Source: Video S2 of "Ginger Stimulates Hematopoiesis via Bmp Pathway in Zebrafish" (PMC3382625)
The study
The authors test whether ginger extract and its purified compounds affect blood formation in zebrafish embryos, including after chemically induced (phenylhydrazine) anaemia, and whether Bmp signalling is involved. They count labelled blood cells passing through an artery in the tail.

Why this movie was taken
It is an untreated, normal reference for that counting assay, at 6 days post-fertilisation. The living embryo is Tg(gata1:dsRed), anaesthetised in tricaine: cells of the red blood cell lineage make the red fluorescent protein DsRed, shown here as white on black. Single panel, fluorescence only, tail region beyond the proctodeum; the target is the caudal artery, part of the dorsal aorta. No vessel is labelled in the frames and the head-tail direction is not marked. 100 frames at 40 frames per second, 2.5 s in total. The filmed area in the paper's method is 327 by 246 µm; there is no scale bar.

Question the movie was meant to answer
In an untreated embryo, how many labelled cells pass through the filmed stretch of artery, and how do they move?

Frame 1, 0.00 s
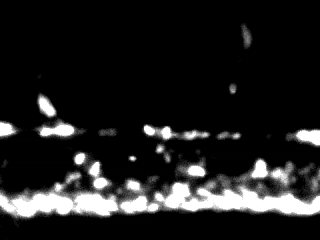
The tail circulation at this stage is a loop: the heart drives blood tailward through the caudal artery, and blood returns through the caudal vein beneath it. In larvae of this age, the caudal haematopoietic tissue lies between the two, a venous plexus where stem cells and erythroid progenitors lodge and mature. Fine intersegmental vessels run dorsally between the muscle blocks. DsRed reports gata1-driven, erythroid-lineage cells; because the protein is long-lived, mature erythrocytes keep it too. Vessel walls and plasma are dark, so the cells alone trace the vessels.

Here, the thin row with cells singly or in short trains separated by gaps is probably the caudal artery. The continuous, saturated band below it is probably the vein, where cells are too crowded to separate. Scattered cells between them fit the plexus, either lodged or passing through, and the few elongated cells above are probably squeezed into intersegmental vessels. Erythroid cells are thus plentiful in this untreated embryo.

The gaps make the artery countable, giving a baseline against which anaemia and recovery can be judged. A single frame shows neither direction nor speed, and the longer arterial signals could be touching cells or one fast cell blurred during exposure.

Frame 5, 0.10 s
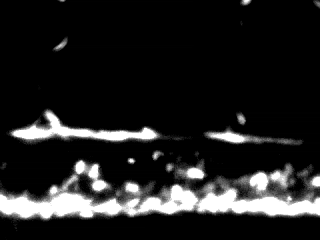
The heart has probably entered systole, and its pressure pulse is accelerating blood along the artery. Arterial cells all move the same way, first at roughly 0.3 mm/s and then at about 1 mm/s or more. Their signals stretch and merge as they speed up, so motion blur adds to any true crowding and makes single cells hardest to count at peak flow.

An edge in the venous band travels the opposite way at about 0.25 mm/s, supporting the artery and vein assignments and placing the tail tip downstream along the artery. At two sites above the artery, one cell moves dorsally while another descends. These are probably arterial intersegmental vessels carrying blood up and venous ones returning it, overlapping in projection, so the descending cells may cross beside the artery without joining it.

Most plexus cells barely shift, though a couple drift toward the vein, as expected of slower flow or temporary lodging there.

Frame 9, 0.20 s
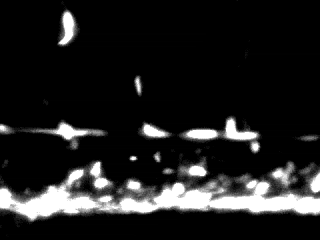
Arterial flow has passed its peak. The leading train advances at about 1.2 mm/s at first, slows to roughly 0.8 mm/s by the end, and separates into distinct signals with plasma gaps, so cells are becoming countable again as the pressure pulse fades.

The same pulse is probably feeding the side branches. Two cells peel off the artery and run dorsally at around 1 mm/s, drawn out along narrow arterial intersegmental vessels, and a third is probably turning into a branch farther tailward. Cells leaving this way reduce the arterial count downstream, so the counting position matters.

Descending cells are slower. One, at about 0.3 mm/s, crosses the level of the artery and continues below it toward the vein without being swept tailward. This strengthens the view that venous intersegmental vessels pass beside the artery, and such cells could be miscounted as arterial.

In the plexus, one cell lengthens and slides toward the vein at about 0.1 mm/s, probably through a narrow channel, while its neighbours stay put.

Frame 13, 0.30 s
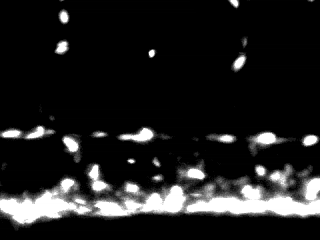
The pulse is waning, probably as the heart relaxes and driving pressure falls. The leading arterial cell slows from about 0.9 to 0.5 mm/s, still moving tailward. Shorter, better-separated signals make counting easier.

The intersegmental vessels slow too. The cell that was turning at the artery has now entered its branch, confirming that arterial cells leave there; it climbs at about 0.8 mm/s, then nearer 0.6. A cell in the middle branch drops from roughly 0.6 to 0.2 mm/s. A descending cell in the vessel nearest the trunk almost stops, but one farther tailward keeps descending at about 0.5 mm/s, so the vessels do not respond uniformly.

Venous return holds near 0.2 mm/s at first, then halves to about 0.1 as the artery slows, so the heartbeat still reaches the vein after narrow branches and the plexus have damped it. Below the artery, two cells descend without being swept along it, again fitting venous intersegmental vessels. Most plexus cells shift together by about 2 µm, as tissue movement would produce, so they are probably lodged.

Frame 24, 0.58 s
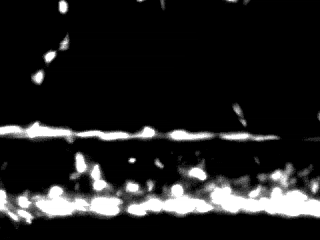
A second heartbeat has probably arrived. Arterial cells first slow from about 0.5 to 0.3 mm/s, still moving tailward, then from about 0.44 s they surge, reaching roughly 1.2–1.4 mm/s. Their signals stretch into a nearly continuous line, so counting is hard again. The interval since the previous surge, about 0.36 s, suggests roughly 165–170 beats per minute.

A new cell leaves the artery and climbs the middle intersegmental vessel at about 0.7 mm/s. Below its origin, a bright cell holds position while arterial cells stream past; it is probably lodged at the branch mouth or in an overlapping vessel, and should not be counted repeatedly.

Descending cells nearest the trunk nearly stall, then reach about 0.25 mm/s with the new pulse. Venous return likewise rises from about 0.1 to 0.2 mm/s, a smaller swing than the artery's, so the vein receives a damped pulse. Most plexus cells stay put, supporting lodging.

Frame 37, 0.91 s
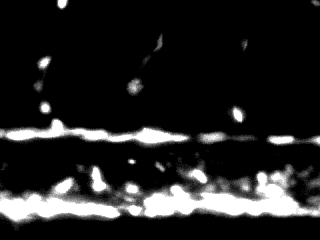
A third heartbeat has probably reached the tail. As the second pulse fades, arterial cells slow to roughly 0.3 mm/s and separate, making 0.63–0.76 s a countable window. At about 0.8 s they surge and their signals fuse again, with gaps returning tailward by 0.91 s. The spacing between surges gives roughly 170 beats per minute.

One cell now traces the whole return route. It descends the tailward intersegmental vessel, crosses the artery's level and reaches the plexus beside the vein at about 0.2 mm/s, without joining arterial flow. A second cell follows, slowing from about 0.45 to 0.3 mm/s, then regaining its speed with the new beat, so venous branches remain pulsatile.

Within the plexus, one elongated cell slides about 30 µm toward the vein and tilts, probably following a channel's bend, while its neighbour stays lodged. The bright cell at the middle branch mouth also holds through this beat.

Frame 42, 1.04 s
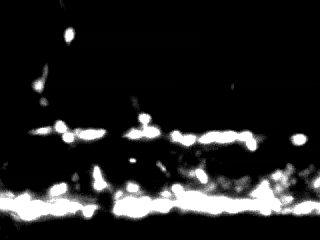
The third pulse is now fading, probably as the heart relaxes. One arterial cell slows from about 1 to 0.5 mm/s, still moving tailward, and the train behind it separates, opening another countable window at about 1.0 s. Some bright clusters still hold several cells, so one signal is not always one cell.

The descending cells slow as well. The leading cell in the tailward vessel drops from about 0.4 to 0.15 mm/s and crosses the level of the artery while arterial cells pass it, the clearest sign yet that this venous branch runs alongside. Another, in the middle, reaches the artery's upper edge, but whether it will bypass the artery is not yet visible. Nearest the trunk, one cell nearly stalls, yet a thin streak leaves the artery and climbs at about 0.7 mm/s, so arterial branches still receive flow.

Venous return slows from about 0.2 to nearer 0.1 mm/s. The sliding plexus cell creeps and flattens toward the vein; its lodged neighbour stays put.

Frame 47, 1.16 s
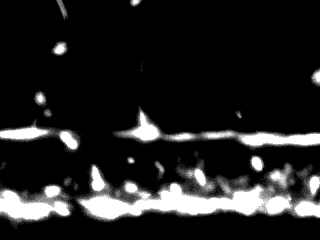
A fourth heartbeat has probably arrived. Arterial cells keep moving tailward at only about 0.3–0.4 mm/s until about 1.11 s, a brief countable window, then reach roughly 1 mm/s or more and stretch into a nearly continuous line. Successive surges, about 0.35 s apart, imply roughly 170 beats per minute.

The venous bypass is now clearer. The cell in the tailward intersegmental vessel emerges fully below the artery at about 0.16 mm/s. Nearest the trunk, two cells creep across the artery's level at about 0.06 mm/s while an arterial cell overtakes them. The middle cell sinks into the artery's outline without being carried tailward, so it is probably bypassing too.

Above the trunk-nearest crossing, a cell climbs at about 0.5 mm/s, then faster with the new pulse, passing a descending cell. Two such narrow vessels overlapping in projection explain this best.

Venous return quickens from about 0.1 to 0.2 mm/s, while most plexus cells stay lodged.

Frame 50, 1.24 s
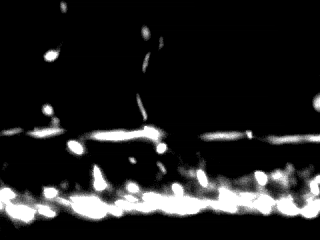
The fourth heartbeat crests and begins to fade. The arterial train following the trunk-nearest crossing peaks at about 1.4 mm/s, then slows to roughly 1.1 as plasma gaps reopen, so counting becomes easier again.

The pulse also feeds the middle intersegmental vessel. Two cells climb out of the artery in succession, the first at about 0.9 slowing to 0.7 mm/s, while another descends in the same projected lane, quickening from about 0.4 to 0.6. Paired arterial and venous vessels overlapping here explain this best.

The middle descending cell has now emerged below the artery, undisturbed by the arterial stream, so it too bypasses. A second bright cell remains at that junction. It was already there before the descender arrived and has not left its place, so the two are separate: one venous cell passing, one probably lodged at the branch mouth. Nearest the trunk, the creeping cell clears the artery at about 0.13 mm/s.

Venous return runs at about 0.15–0.2 mm/s, and most plexus cells stay lodged.

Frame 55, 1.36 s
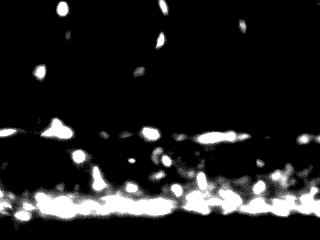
The fourth pulse is fading, probably as the heart relaxes. A tailward arterial train slows from about 1.1 to 0.55 mm/s and plasma gaps widen, opening a countable window from about 1.31 s, although some signals still hold several cells.

The middle intersegmental climbers slow from about 0.9 to 0.45 mm/s and pass a descender in the same projected lane, again fitting paired arterial and venous vessels.

Bypass is seen once more at the tailward site: a small cell overlapping the artery at 1.24 s drops below it at about 0.25 mm/s while the arterial train moves on. Nearest the trunk, a descending cell reaches the artery at about 0.12 mm/s and merges with a passing cluster. That cluster therefore overcounts arterial cells if the descender is bypassing too, as is likely.

At the middle junction, one bright cell holds at artery level while another sinks away, strengthening the distinction between lodged and slow venous cells. Venous return stays near 0.2 mm/s until about 1.3 s, then slows to about 0.12.

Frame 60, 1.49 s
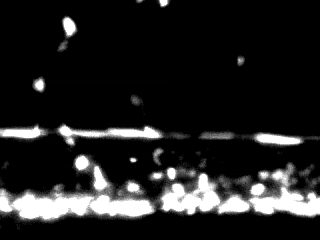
The artery reaches the end of one heart cycle and a fifth pulse probably arrives. The leading tailward cluster slows to about 0.35–0.4 mm/s, leaving a countable window until about 1.44 s. It then accelerates to roughly 0.6–0.8 mm/s as upstream signals fuse; this surge, about 0.35 s after the last, keeps the rate near 170 beats per minute.

The slow phase resolves the merged cluster nearest the trunk. Its arterial part moves on, while the descender stays and extends below the artery at roughly 0.06 mm/s, supporting bypass and overcounting. At the middle junction an overlapping arterial cell likewise moves on tailward, leaving the bright cell at the branch mouth in place. It briefly extends a point dorsally, perhaps pulled by flow into the branch, without leaving.

Intersegmental flow is still waning: the middle climber slows from about 0.4 to 0.25 mm/s, and the tailward descender from about 0.45 to 0.2. A bypassed cell nearly stalls on entering the plexus. The vein falls to about 0.1 mm/s, then quickens to about 0.2 together with the new arterial pulse.

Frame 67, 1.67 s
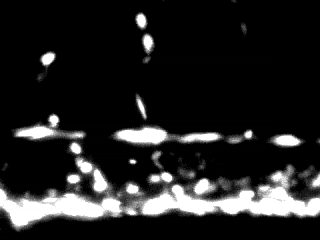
The fifth heartbeat crests and begins to fade. An arterial train peaks at about 1.4 mm/s, then slows to roughly 0.7–0.9; wide plasma gaps by 1.67 s make counting easier.

The pulse also drives both intersegmental directions. Nearest the trunk, a thin streak leaves the artery and climbs past two descenders moving at about 0.2 mm/s. In the middle vessel, descenders reach roughly 0.5 mm/s as a cell squeezes out of the artery and climbs at about 0.6. It probably came with the passing train, because the bright cell at the branch mouth shows again whenever a gap passes.

At the trunk-nearest crossing, a bright cell sinks clear of the artery at about 0.1 mm/s while a gap opens above it, clear support for venous bypass. Just below, one rounded plexus signal separates into two cells, too fast for division, so they had overlapped.

Venous return holds near 0.2 mm/s, a little faster midway along the filmed stretch. Cells fill a ventral bulge at its trunkward end, where they almost stall.

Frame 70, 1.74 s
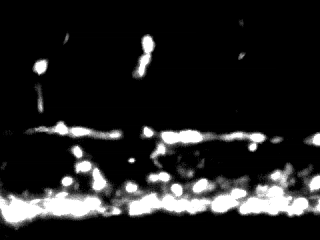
The fifth pulse is fading, probably as the heart relaxes. Arterial trains slow from about 0.6 to 0.35 mm/s, still moving tailward, and wide plasma gaps make this a countable window.

The gaps show venous cells bypassing the artery at all three sites. Nearest the trunk, a descender sinks into the artery's outline at about 0.15 mm/s while the arterial train slides past. In the middle, a cell emerges beneath a departing arterial cluster, beside a dim hooked signal that keeps its place. Farther tailward, a small cell drops from artery level to below it at about 0.16 mm/s. The bright cell at the middle branch mouth is again left behind as the train departs, so it still looks lodged.

Arterial branches still receive cells: one leaves nearest the trunk and climbs at about 0.6 mm/s. The middle climber slows from about 0.7 to 0.4 mm/s as it meets descenders moving at about 0.3, overlapping them without blocking, as paired vessels would allow. Venous return slows from about 0.15 to 0.1 mm/s.

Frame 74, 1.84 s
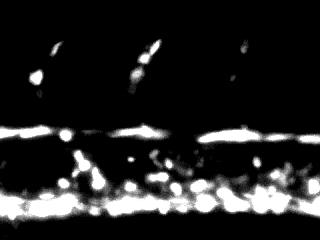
The artery passes through its slow phase and a sixth heartbeat probably arrives. Arterial trains creep tailward at about 0.35 mm/s until roughly 1.80 s, a brief countable window, then reach about 0.75 mm/s and elongate, again about 0.35 s after the last surge. The vein quickens no later than the artery, from about 0.1 to 0.2 mm/s, so no delay between them can be resolved.

Nearest the trunk, a climber meets a descender, merges with its signal and emerges above it at about 0.5 mm/s, while the descender continues at 0.1. Such narrow vessels would hardly let cells pass, so this strongly supports paired arterial and venous vessels overlapping in projection.

A cell at the trunk-nearest crossing stays behind as its train departs, sinking slowly. At the middle branch mouth, the bright cell holds until the next train engulfs it, hiding it from the count.

The cell below the middle junction descends beside the dim hook, which stays put, so the hook is probably a lodged cell or cell remains rather than the descender's path.

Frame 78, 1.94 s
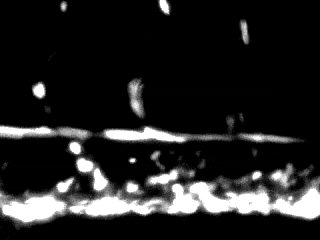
The sixth pulse is near its peak. The leading arterial train speeds up from about 1.2 to 1.4 mm/s and leaves the filmed stretch, while signals behind it stretch and fuse, closing the countable window.

One dim cell now shows venous bypass from start to finish. At the tailward site it sits on the artery's upper edge at 1.84 s, is hidden as the train passes, then emerges below at an average of about 0.25 mm/s. The bright cell at the trunk-nearest crossing does the same at about 0.16 mm/s, so neither belongs in the arterial count. At the middle branch mouth, a cell still holds, visible when a gap passes.

Both intersegmental directions quicken: climbers reach about 0.5–0.8 mm/s, while a new tailward descender enters from the dorsal side at about 0.8. The middle and trunk-nearest descenders manage only 0.1–0.3, so venous branches differ in flow. Bypassed cells settle among plexus cells at about 0.12 mm/s, and the vein returns blood at roughly 0.15–0.2.

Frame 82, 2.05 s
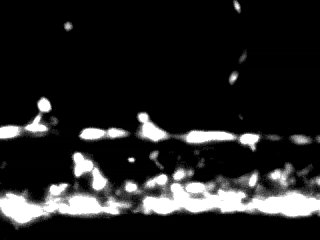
The sixth pulse is fading, probably as the heart relaxes. The leading edge of arterial pressure has passed: one train slows from about 1.2 to 0.6 mm/s, still moving tailward, and plasma gaps reopen, giving a countable window from about 2.02 s.

The tailward site now shows both halves of a vessel pair. A dim cell climbs past a brighter descender at about 0.7, then 0.45 mm/s, while the descender slows from about 0.55 to 0.35. Beside them, another dim cell sinks through the artery's level at about 0.25–0.3 mm/s and emerges below, again bypassing it.

Two middle descenders slow from about 0.35 to 0.2 mm/s, and the lower merges with an arterial cluster, inflating any count there. Nearest the trunk, an arterial signal extends dorsally, probably a cell entering a branch.

The bypassed cell below closes on slower plexus cells at about 0.1 mm/s; its neighbour changes shape, perhaps squeezed at a channel fork. Venous return holds near 0.2 mm/s while the artery is already slowing.

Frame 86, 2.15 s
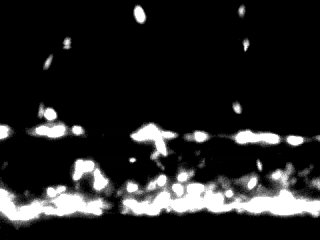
The sixth pulse is nearly spent, probably in late diastole: two arterial trains slow together from about 0.65 to 0.35 mm/s, still moving tailward, keeping the countable window open with no seventh surge yet.

The dorsal extension nearest the trunk was indeed a cell entering an arterial branch. It passes the bright descender and climbs at about 0.6, then 0.45 mm/s, and a second climber follows. The descender sinks at only about 0.1. At the tailward site, a dim climber and a brighter descender merge at 2.10 s, then separate beyond each other, again fitting paired vessels. A large cell also enters the middle vessel from the dorsal side, descending at about 0.26 mm/s.

The merged middle cluster resolves: one cell elongates below the artery at roughly 0.15 mm/s while another descender takes its place, confirming overcounting there. Tailward, a small cell also clears the artery at about 0.2.

Venous return dips to about 0.12 mm/s, then begins to recover toward 0.16 while the artery is still slowing. Bypassed cells settle against nearly stationary plexus neighbours.

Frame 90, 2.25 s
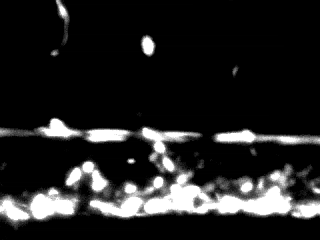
A seventh heartbeat has probably arrived. The artery's leading cell advances tailward at about 0.55 mm/s until 2.17 s, then trains reach roughly 1.2–1.4 mm/s and stretch, closing the countable window. The surge comes about 0.35 s after the last, still near 170 beats per minute, so the rhythm looks regular.

The pulse reaches both intersegmental directions. Nearest the trunk, two climbers accelerate to about 1 mm/s, the first merging with a descender and emerging above it. The large middle descender quickens from about 0.26 to 0.4 mm/s, a tailward one from 0.2 to nearly 0.4. The bright trunk-nearest descender, however, sinks into the artery's outline at only 0.1, staying while trains pass.

At the middle junction, two cells now lie separately below the artery, the leading one sinking at about 0.2 mm/s, further evidence of venous bypass. The arched plexus signal resolves into three cells as one slides toward the vein, where return rises from about 0.17 to 0.25 mm/s.

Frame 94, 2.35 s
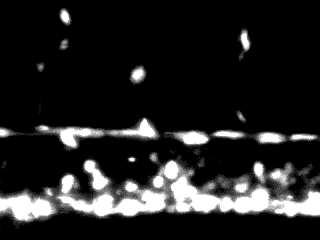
The seventh heartbeat passes its peak in the artery. A plasma gap travels tailward at about 1.3 mm/s until roughly 2.32 s, then arterial cells slow to nearer 0.9–1.0. Gaps reopen first in the tailward half, so cells are becoming countable there while trunkward signals are still fused.

The tailward branch shows the pulse most strongly. A bright cell that bulged at artery level emerges below it and reaches the plexus at about 0.4 mm/s, a faster bypass than most earlier ones, and a new descender enters from the dorsal side at about 0.7. The middle descender keeps to about 0.3. Nearest the trunk, the bright cell finally sinks below the artery at about 0.2 mm/s while trains pass.

At the middle junction, an arterial signal now points dorsally, perhaps a cell entering the branch. Below it, the trailing bypassed cell catches the slower leader and their signals merge, suggesting a queue at the plexus. One arch cell slides on toward the vein at about 0.1 mm/s while its neighbours stay lodged. Venous return runs at about 0.23 mm/s.

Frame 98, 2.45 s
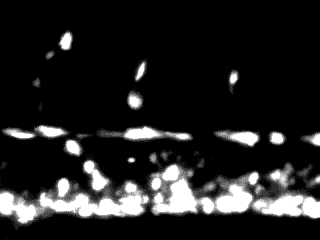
The seventh pulse is fading, probably as the heart relaxes: a round arterial cell, now isolated, slows from about 0.7 to 0.33 mm/s, still moving tailward, and wide plasma gaps reopen a countable window.

At the middle junction, the dorsal-pointing signal was indeed a cell entering the arterial branch. It climbs at about 0.6 mm/s, merges with the large descender near 2.40 s and emerges above it, while the descender continues at about 0.26, again fitting paired vessels. The tailward descender slows from about 0.7 to 0.4 mm/s. Ahead of it, a dim cell reaches the artery and merges with a train, which now bulges ventrally, probably another bypass in progress.

Nearest the trunk, the bypassing cell is fully clear of the artery, sinking at about 0.1 mm/s. Venous return falls from about 0.2 to 0.12 mm/s.

Overall, seven surges about 0.35 s apart make flow pulsatile but steadily tailward. Fair arterial counts need these slow phases, with branching and bypassing cells, and the one lodged at the middle branch mouth, kept separate.

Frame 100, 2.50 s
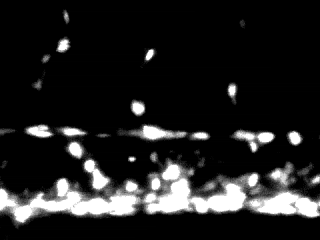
The artery has settled into its end-of-cycle slow phase. Cells coast tailward at a steady 0.35 mm/s or so without stopping, perhaps because the bulbus arteriosus, known in zebrafish as an elastic outflow chamber [PMC8875079], keeps pushing blood between beats. No eighth surge is visible before the movie ends, so cells remain countable. Even so, one trunkward signal now shows two cells riding side by side, so it should not be counted as one.

The ventral bulge on the tailward train was indeed a bypass: a small cell emerges below the artery at about 0.1 mm/s while its arterial neighbours move on.

The branches slow together. The middle climber drops from about 0.6 to 0.37 mm/s, its neighbouring descender to 0.16, and the tailward descender from 0.4 to 0.25. Nearest the trunk, a slender climber emerges above a slow descender, again fitting paired vessels. Venous return falls to about 0.11 mm/s, while most plexus cells stay lodged.

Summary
The heart sends blood tailward through the caudal artery in pulses. DsRed-carrying erythroid cells surged at roughly 0.07, 0.44, 0.78, 1.13, 1.48, 1.82 and 2.17 s, about 0.35 s apart, implying some 170 beats per minute. The arterial cells reached roughly 1.2–1.4 mm/s at the peaks and coasted down to about 0.25–0.35 mm/s between them, without stopping or reversing. Blood returned along the probable caudal vein at about 0.1–0.25 mm/s, with a weaker pulse.

Some arterial cells turned dorsally into intersegmental branches (0.20–0.30, 2.15 and 2.45 s). Others descended, crossed the artery's level without being carried tailward, and reached the plexus (0.91, 1.94 and 2.50 s). These lanes are best explained as arterial and venous vessels overlapping in projection, probably one from each side of the body. Other work at this age finds intersegmental vessels on both sides, about half arteries and half veins [PMC6737902]. In the probable caudal haematopoietic tissue, several cells held their places throughout while a few slid toward the vein. One bright cell at the middle branch mouth also stayed from first frame to last. Overall the system repeated its cycle without lasting change.

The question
The movie answers it partly. How the cells move is clear: arterial cells travel one way, in pulses, singly or in trains. How many pass can only be estimated. Slow phases showed about 5–9 separate signals in the 327 µm stretch, one formed at least partly by the stationary cell. Flow averaged about 0.73 mm/s, so some 1.8 mm of blood column, or 5–6 filmed stretches, went by. That makes roughly 35 moving signals, near 14 per second. Many are clusters: if single cells are about 14 µm long, the true number is probably nearer 70. Peak-flow blur (0.91 s) hides cells, while crossing venous cells inflate the count (1.49 and 2.05 s). Slow windows near 0.63–0.76, 1.31–1.44, 2.02–2.15 and 2.40–2.50 s count best. One untreated embryo cannot show treatment effects.

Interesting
1. Arterial flow persists between beats (1.80 and 2.50 s). Elastic recoil of the bulbus arteriosus, described as a Windkessel organ in zebrafish [PMC8875079], or of the arteries could sustain it. The flow is certain, its cause here a guess. Imaging the heart and tail together, and stiffening or disrupting the bulbus, would test this.

2. Venous return quickens with the artery or about one frame (25 ms) before it (1.49 and 1.84 s), never clearly after. The pulse may cross the capillary beds, or the filling heart may draw blood back; the timing leans toward the heart. I am fairly sure of the pulsatility, unsure of its source. Faster imaging at several positions along the vein, synchronised to the heartbeat, would show which way the pulse travels.

3. Several DsRed signals stay put from start to finish: a tiny spot below the artery, an elongated cell nearer the trunk, and the cell at the middle branch mouth, which arterial trains stream past. They could be niche-held progenitors, trapped erythrocytes, or cell remains inside macrophages. That they stayed for 2.5 s is clear; their identity is not. Hours-long imaging with endothelial, progenitor and macrophage reporters would distinguish these.

